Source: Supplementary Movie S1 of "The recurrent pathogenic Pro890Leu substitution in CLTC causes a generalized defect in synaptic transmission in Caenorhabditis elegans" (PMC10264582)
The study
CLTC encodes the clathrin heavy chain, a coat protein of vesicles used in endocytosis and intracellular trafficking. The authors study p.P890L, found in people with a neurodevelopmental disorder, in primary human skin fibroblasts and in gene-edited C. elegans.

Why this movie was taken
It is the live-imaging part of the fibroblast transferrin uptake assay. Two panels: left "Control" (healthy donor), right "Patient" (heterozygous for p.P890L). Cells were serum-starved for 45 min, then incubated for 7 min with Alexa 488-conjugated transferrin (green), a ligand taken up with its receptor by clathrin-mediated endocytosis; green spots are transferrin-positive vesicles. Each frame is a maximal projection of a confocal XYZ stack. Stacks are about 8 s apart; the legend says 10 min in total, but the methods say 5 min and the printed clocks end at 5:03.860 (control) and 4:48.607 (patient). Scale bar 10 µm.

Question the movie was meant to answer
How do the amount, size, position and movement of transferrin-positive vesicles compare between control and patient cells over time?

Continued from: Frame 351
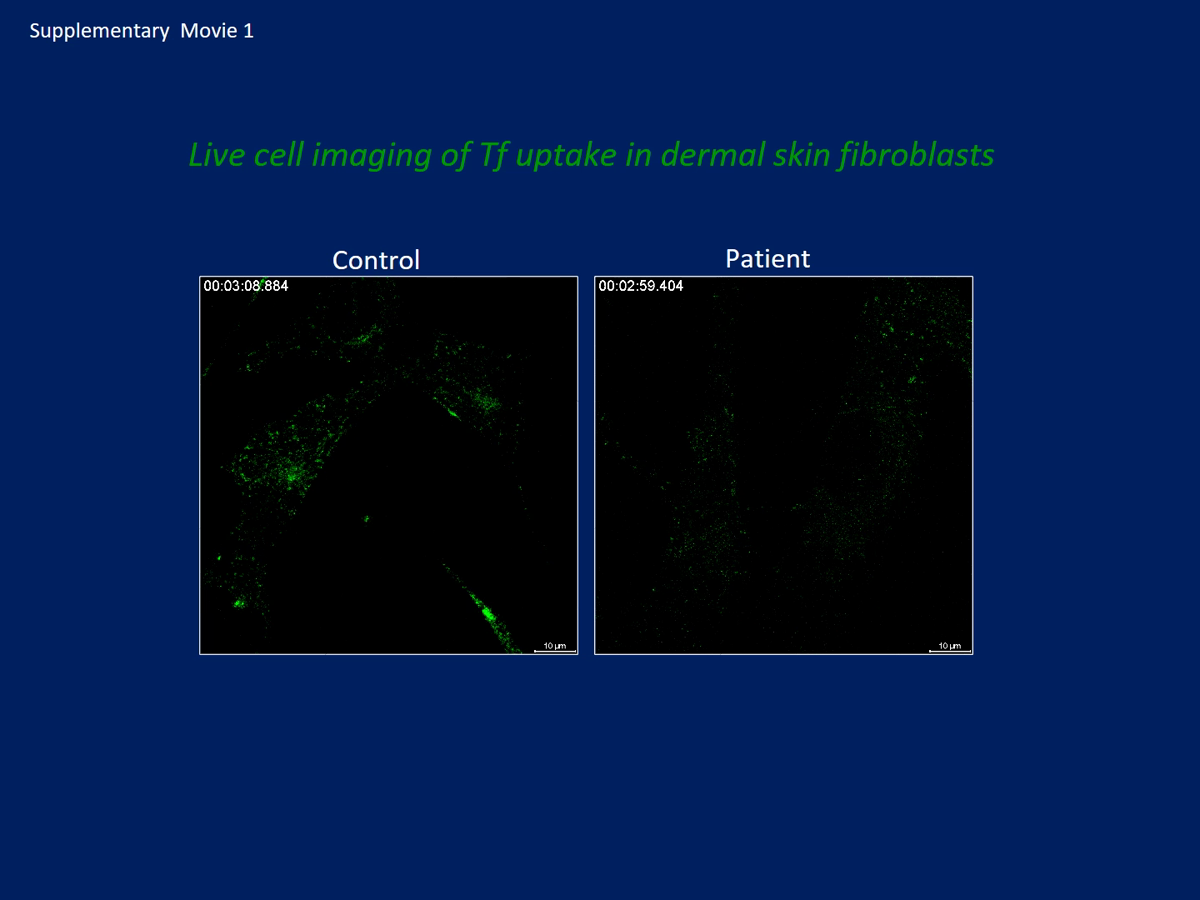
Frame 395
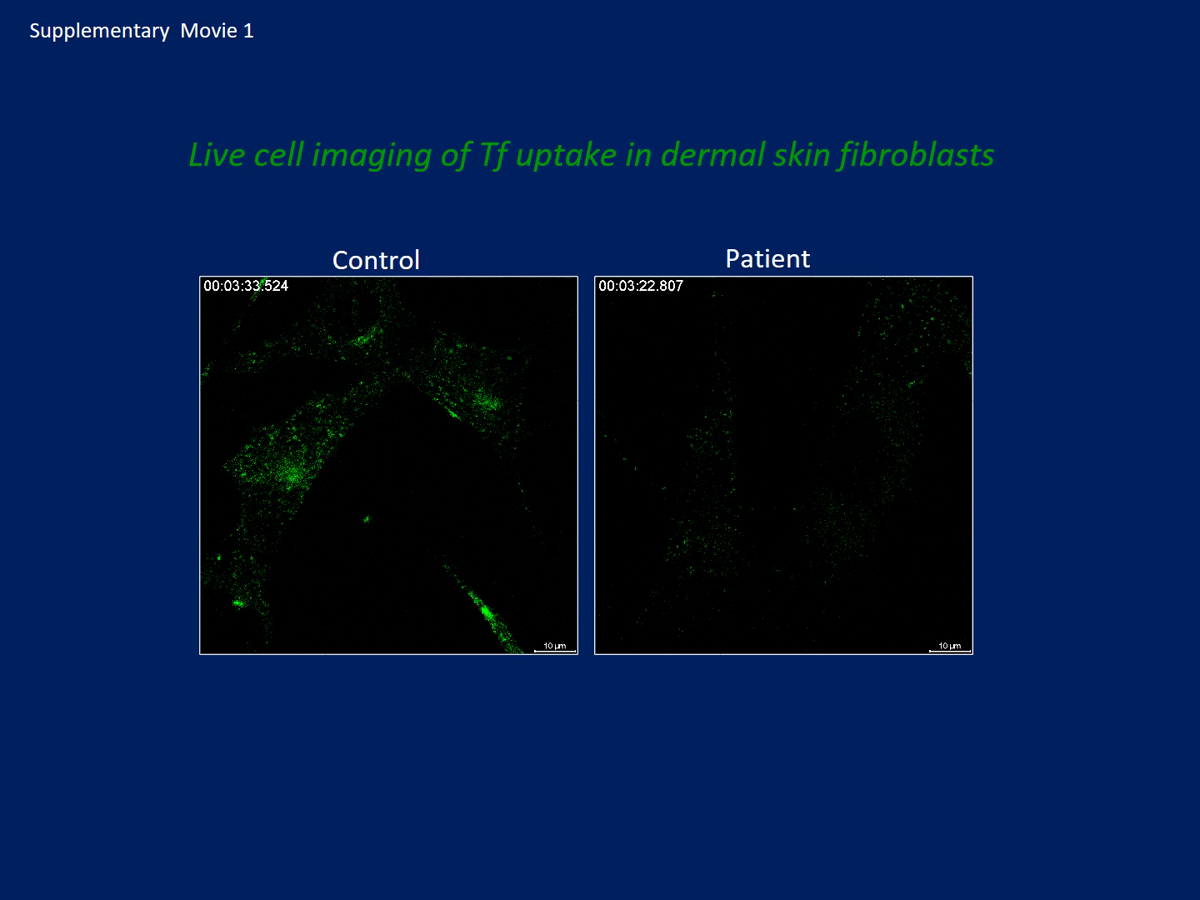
Control cells seem to have kept a large share of their transferrin cargo after three and a half minutes. They stay faint for about 16 s, then carriers reappear within 8 s in all three cell bodies, around the same juxtanuclear clusters, again too quickly for endocytosis. In HeLa cells most internalised transferrin has left by about 20 min (PMC4571095), so some loss could be under way but hidden by the flicker. Continued uptake could also offset it if labelled transferrin remains in the medium.

The patient spot below the upper cell's densest region, again elongated or paired, has now held for more than two minutes, since its parts came together at 1:02, which favours tethering over a brief pause. Along the far-left process, the two prominent puncta trade places as the brighter one, but neither travels.

The broad patient cell dims sharply and partly recovers, yet its puncta still border the signal-poor oval along one side and in the patch below it, without a compact cluster.

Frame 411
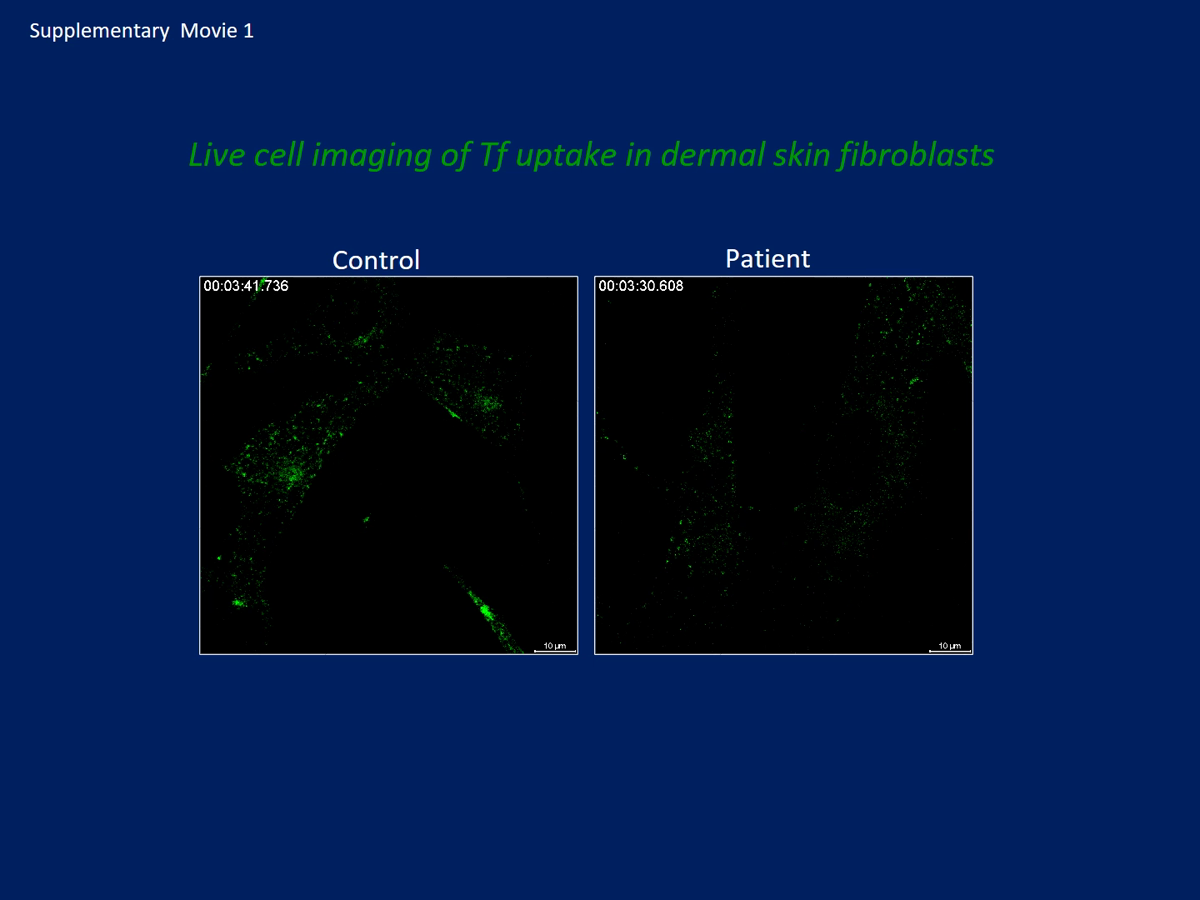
Control and patient cells show no net transferrin uptake or release that I can separate from flicker. Faint carriers drop out across all three control cell bodies within 8 s, too broadly for recycling, while the juxtanuclear clusters and lower-edge accumulation stay. The upper cell's cluster is reduced to its brightest part and dims somewhat more than the other two, but one stack during a general drop is not evidence of emptying.

Patient cells change the other way: larger puncta stand out in the upper cell, along the middle row and near the middle cell's lower left margin, probably endosomes already present that are now better detected. In the far-left process, at least two spots keep their places while the one nearest the middle cell fades, consistent with paused or tethered endosomes.

Puncta border the broad patient cell's signal-poor oval more clearly, along one side and below it, the same diffuse population seen in earlier stacks, still without a compact cluster.

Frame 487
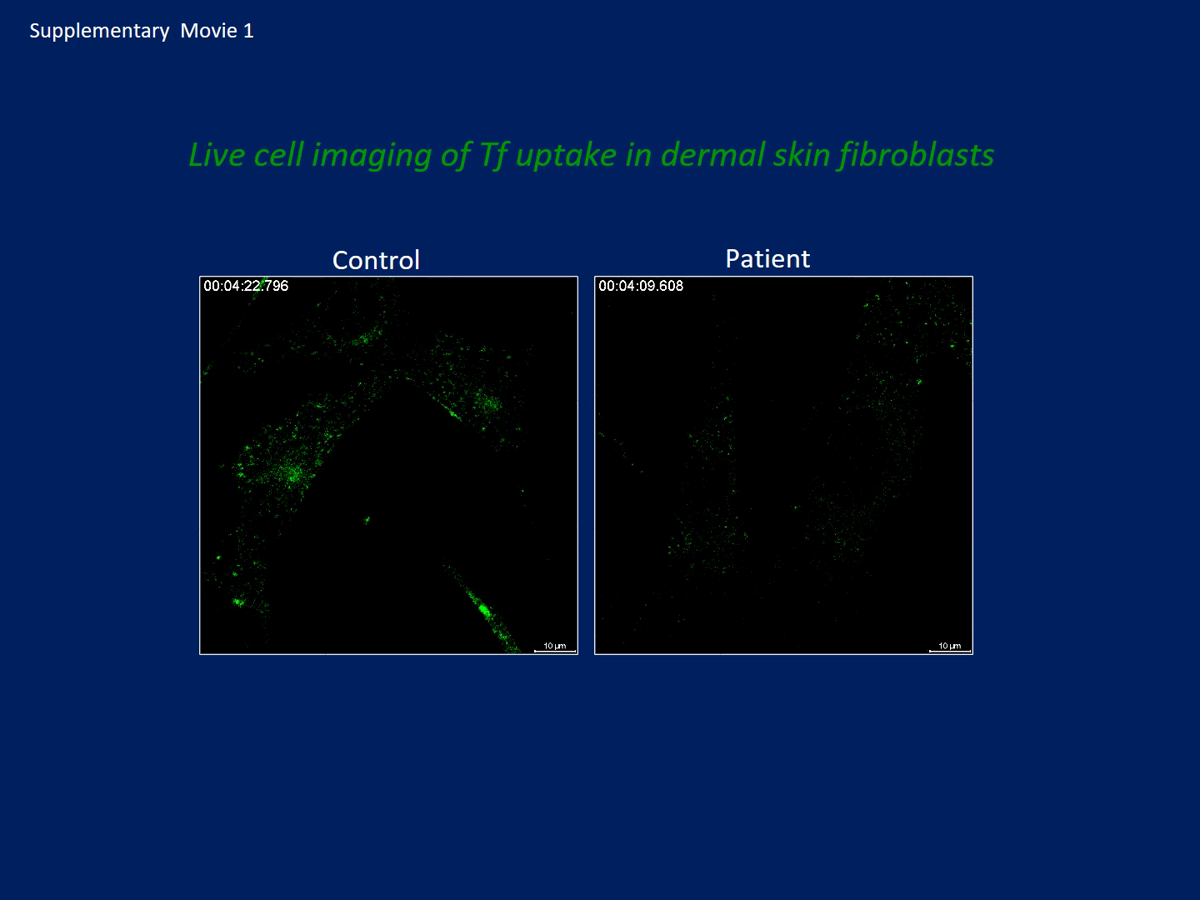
Control cells keep their juxtanuclear clusters for another 41 s, now at least 11 min after transferrin was added, so loss to recycling is either slow or balanced by continued delivery. In the left-hand cell, the cluster keeps its bright centre and fades outward into fine puncta. That fits carriers gathered around a microtubule-organising centre, though no microtubules are labelled here. The upper cell's cluster is shorter than earlier, about 3 rather than 4-5 µm, and over several stacks stays some 15% weaker relative to the left-hand one, so it may be losing or rearranging some cargo, or leaving the best-focused plane. A single punctum stands out in the last stack on the line below the right-hand cell, and could be a carrier arriving or one newly detected.

Patient puncta thin out over several stacks, including those at the middle cell's lower left margin. Recycling could contribute, but similar lows have recovered before. The spot below the upper cell's densest region, stationary until now, shifts about 1.5 µm toward the cell's margin, so any tether is loose or has moved with it. The broad cell still forms no compact cluster.

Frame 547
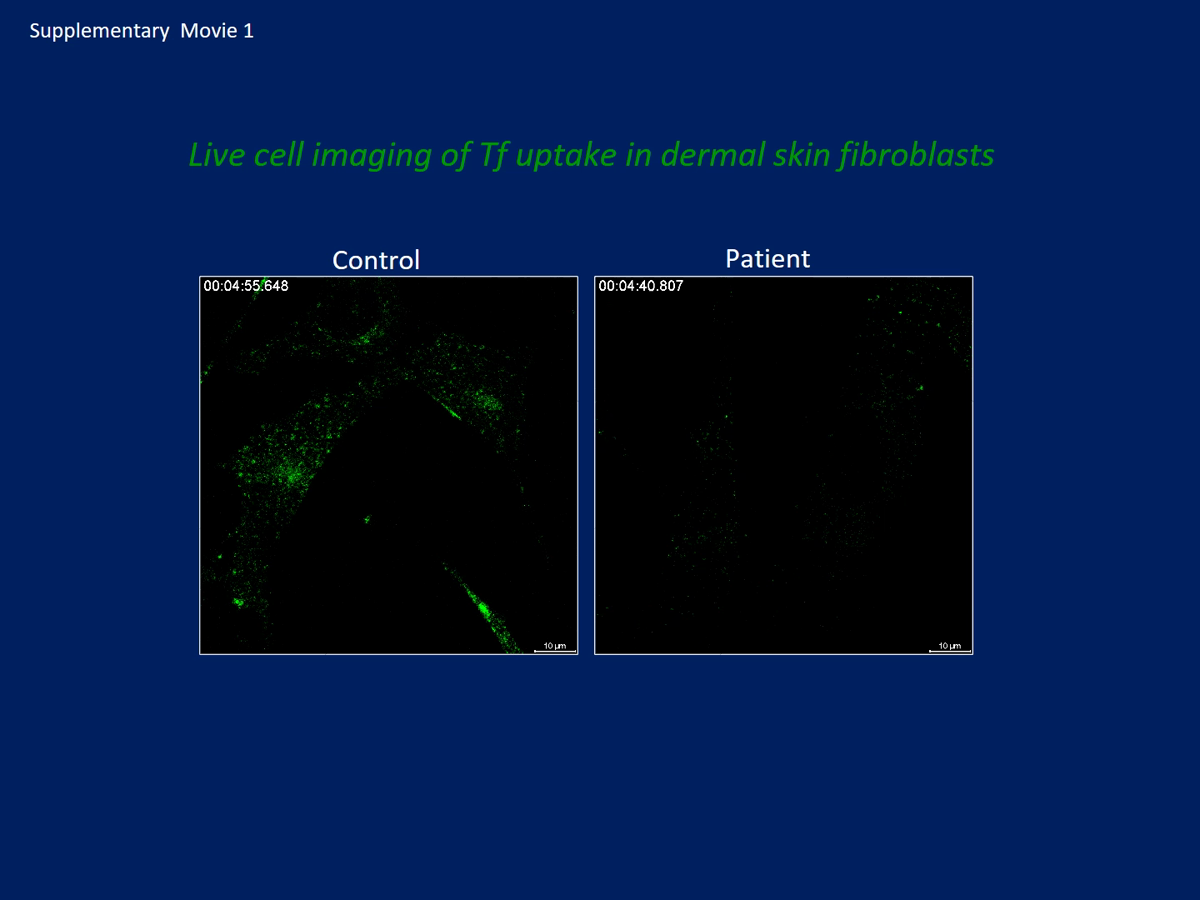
Control cells still carry much of their transferrin nearly 12 min after it was added, so recycling has not emptied their endosomes. In the last 8 s, carriers fill out all three cell bodies and again border the upper cell's probable nucleus, too quickly for uptake. The juxtanuclear clusters and lower-edge accumulation keep their places. Larger puncta between the left-hand cluster and the upper edge stand out again, so they have persisted through the dimmer stacks. Fine puncta also trace the line below the right-hand cell, supporting a thin cell margin.

Patient cells fade over several stacks to the lowest level of the recording so far, about a third of their average in the first minute or so, most sharply at the end. Recycling may contribute, but so abrupt a final drop probably includes a detection loss. Bleaching is a weak explanation if both samples were imaged alike, because the isolated control spot has kept its brightness. The spot below the upper cell's densest region survives within 1-2 µm of its earlier position, consistent with loose tethering. The broad cell keeps a faint band beside its probable nucleus and a patch below it, without a compact cluster.

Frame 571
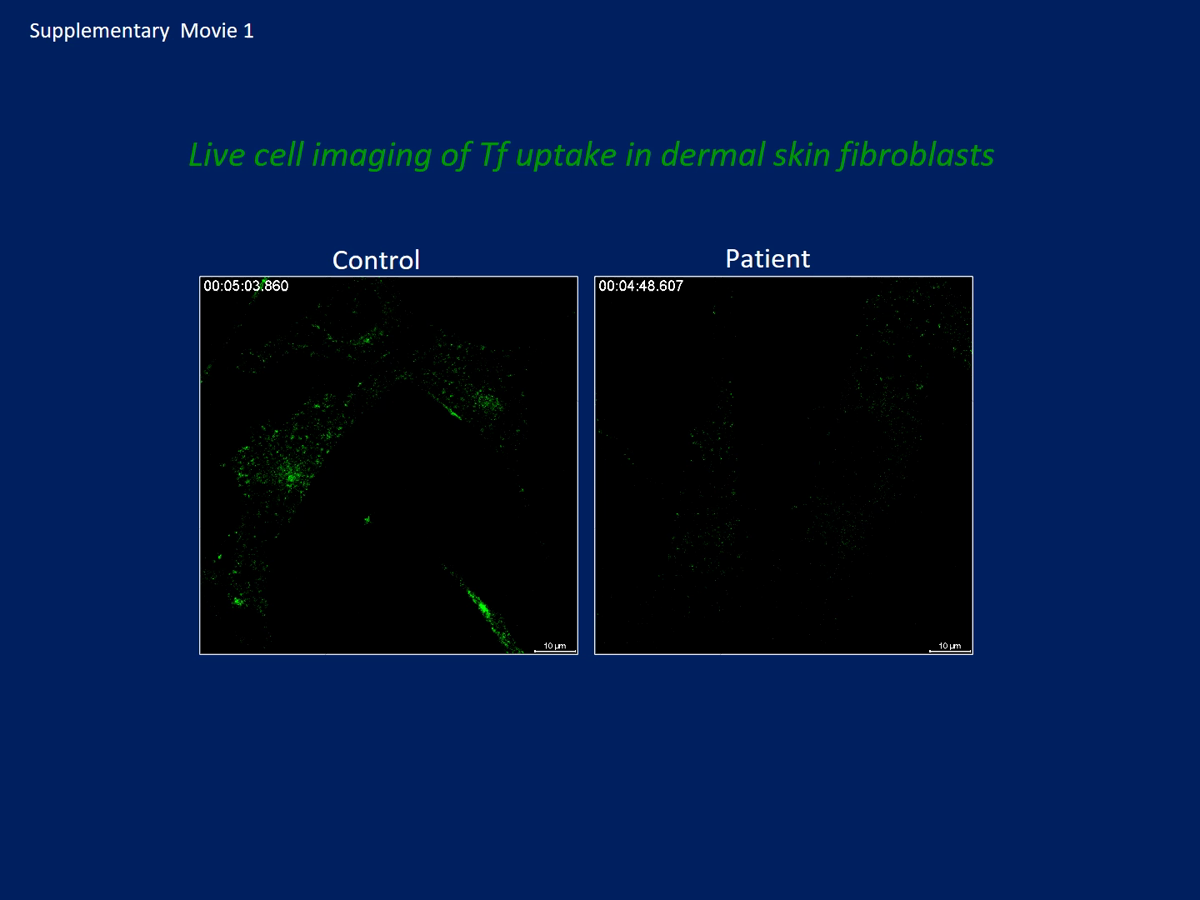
Control cells finish the recording with their endosomal layout largely intact. Faint carriers thin out within 8 s in the upper and right-hand cells, where the upper cell's probable nucleus loses most of its outline, while the left-hand cell's central cluster and larger puncta change little. The drop is again too quick for recycling. The lower-edge accumulation ends about 2.4 µm from where it began, and the tip of the left-hand cell has drawn in by almost 2 µm over the recording, so the cells were slowly changing shape.

In patient cells, fine puncta become slightly clearer around the broad cell's signal-poor oval and in the patch below it, while several larger spots dim. This opposite change suggests a shift in focus or detection rather than splitting endosomes, and supports some detection loss in the last drop. The probably tethered spot dims but stays put.

Over almost 5 min, patient cells show on average less detectable transferrin, smaller puncta and no compact juxtanuclear cluster. This is compatible with p.P890L reducing uptake or altering endosomal positioning, but receptor number and cell-to-cell variation remain alternatives. Vesicle speed cannot be compared at this sampling.

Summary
Fibroblasts import iron by carrying receptor-bound transferrin into endosomes through clathrin-coated vesicles. From other work, transferrin then recycles to the surface, directly or through a juxtanuclear compartment (PMC4571095).

At time zero, after the 7 min pulse, control cells already hold many carriers, with clusters in three cell bodies; in the upper cell the cluster lies beside a probable nucleus. These clusters stay within about 1-1.5 µm until 5:03, nearly 12 min after transferrin was added, while some of the smaller puncta around them rearrange. This fits a long-lived compartment exchanging carriers, though exchange was not resolved. A bright accumulation on the right-hand cell's lower edge slides almost 3 µm along the margin in the first two minutes, then rests.

Patient cells hold fainter, mostly finer puncta. They form no compact cluster by 4:48, but from the first stack the broad cell has a loose band and patch of puncta around its probable nucleus. Two bright structures 3-5 µm apart come together at 1:02 and then stay as one spot. Other large spots, including two in the far-left process, stay nearly in place, and patient signal drops to its lowest in the last two stacks.

Cell-wide brightness swings within 8 s in both samples are too fast for uptake or recycling, are unrelated between the samples, and include an isolated spot outside any visible cell, so they probably reflect detection. I saw no definite net uptake.

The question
The movie answers this partly. Amount: control cell bodies average two to three times the patient signal, but not at every moment; when control detection drops, patient cells match or exceed them (0:16, 1:22 on the control clock). Position: control carriers cluster compactly beside probable nuclei, and the clusters survive those drops, whereas patient carriers stay dispersed or form only a diffuse juxtanuclear band. Size: patient puncta are smaller, typically 0.6-0.7 µm across against 0.8-0.9 µm, with fewer large ones, and this holds when control cells are equally dim; both values are near the resolution of the movie. Movement: about two thirds of the brightest control puncta, but fewer than half of the patient ones, are found again in place 8 s later. Patient carriers therefore show no sign of being less mobile, but faint spots are also lost more easily, and speeds cannot be compared. Reduced uptake caused by p.P890L is compatible but unproven: this is one field per donor, without receptor measurements, and uptake before time zero was not recorded.

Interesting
First, patient cells lack a compact juxtanuclear cluster even when more puncta are visible (1:57), while control clusters remain when dimmed to the same level (0:16). The variant might alter endosome positioning or concentration as well as uptake. Confidence is moderate for the pattern, low for the cause. Staining Rab11, transferrin receptor and microtubules, with cargo load matched, would separate these.

Second, the accumulation on the right-hand control cell's lower edge slides at about 1.3-1.5 µm/min and then stops, still there at 5:03. That is far slower than microtubule motors but similar to actin-driven surface transport in other cells (PMC2518865, PMC5299216). It could be folded membrane, crowded endosomes or a clathrin plaque, which can live 2-16 min (PMC2731173). Confidence is high that it moves and persists, low on identity. TIRF imaging of clathrin, AP2 and actin, plus an acid wash to strip surface transferrin, would test this.

Third, two patient transferrin structures, once joined by a faint line (0:16), come together at 1:02 and stay together for the rest of the movie, while shifting toward the cell margin late on. A shortening tubule or two endosomes docking or fusing would fit. Confidence is high for the event, low for the mechanism. Faster imaging with Rab5 or EEA1 would separate these.

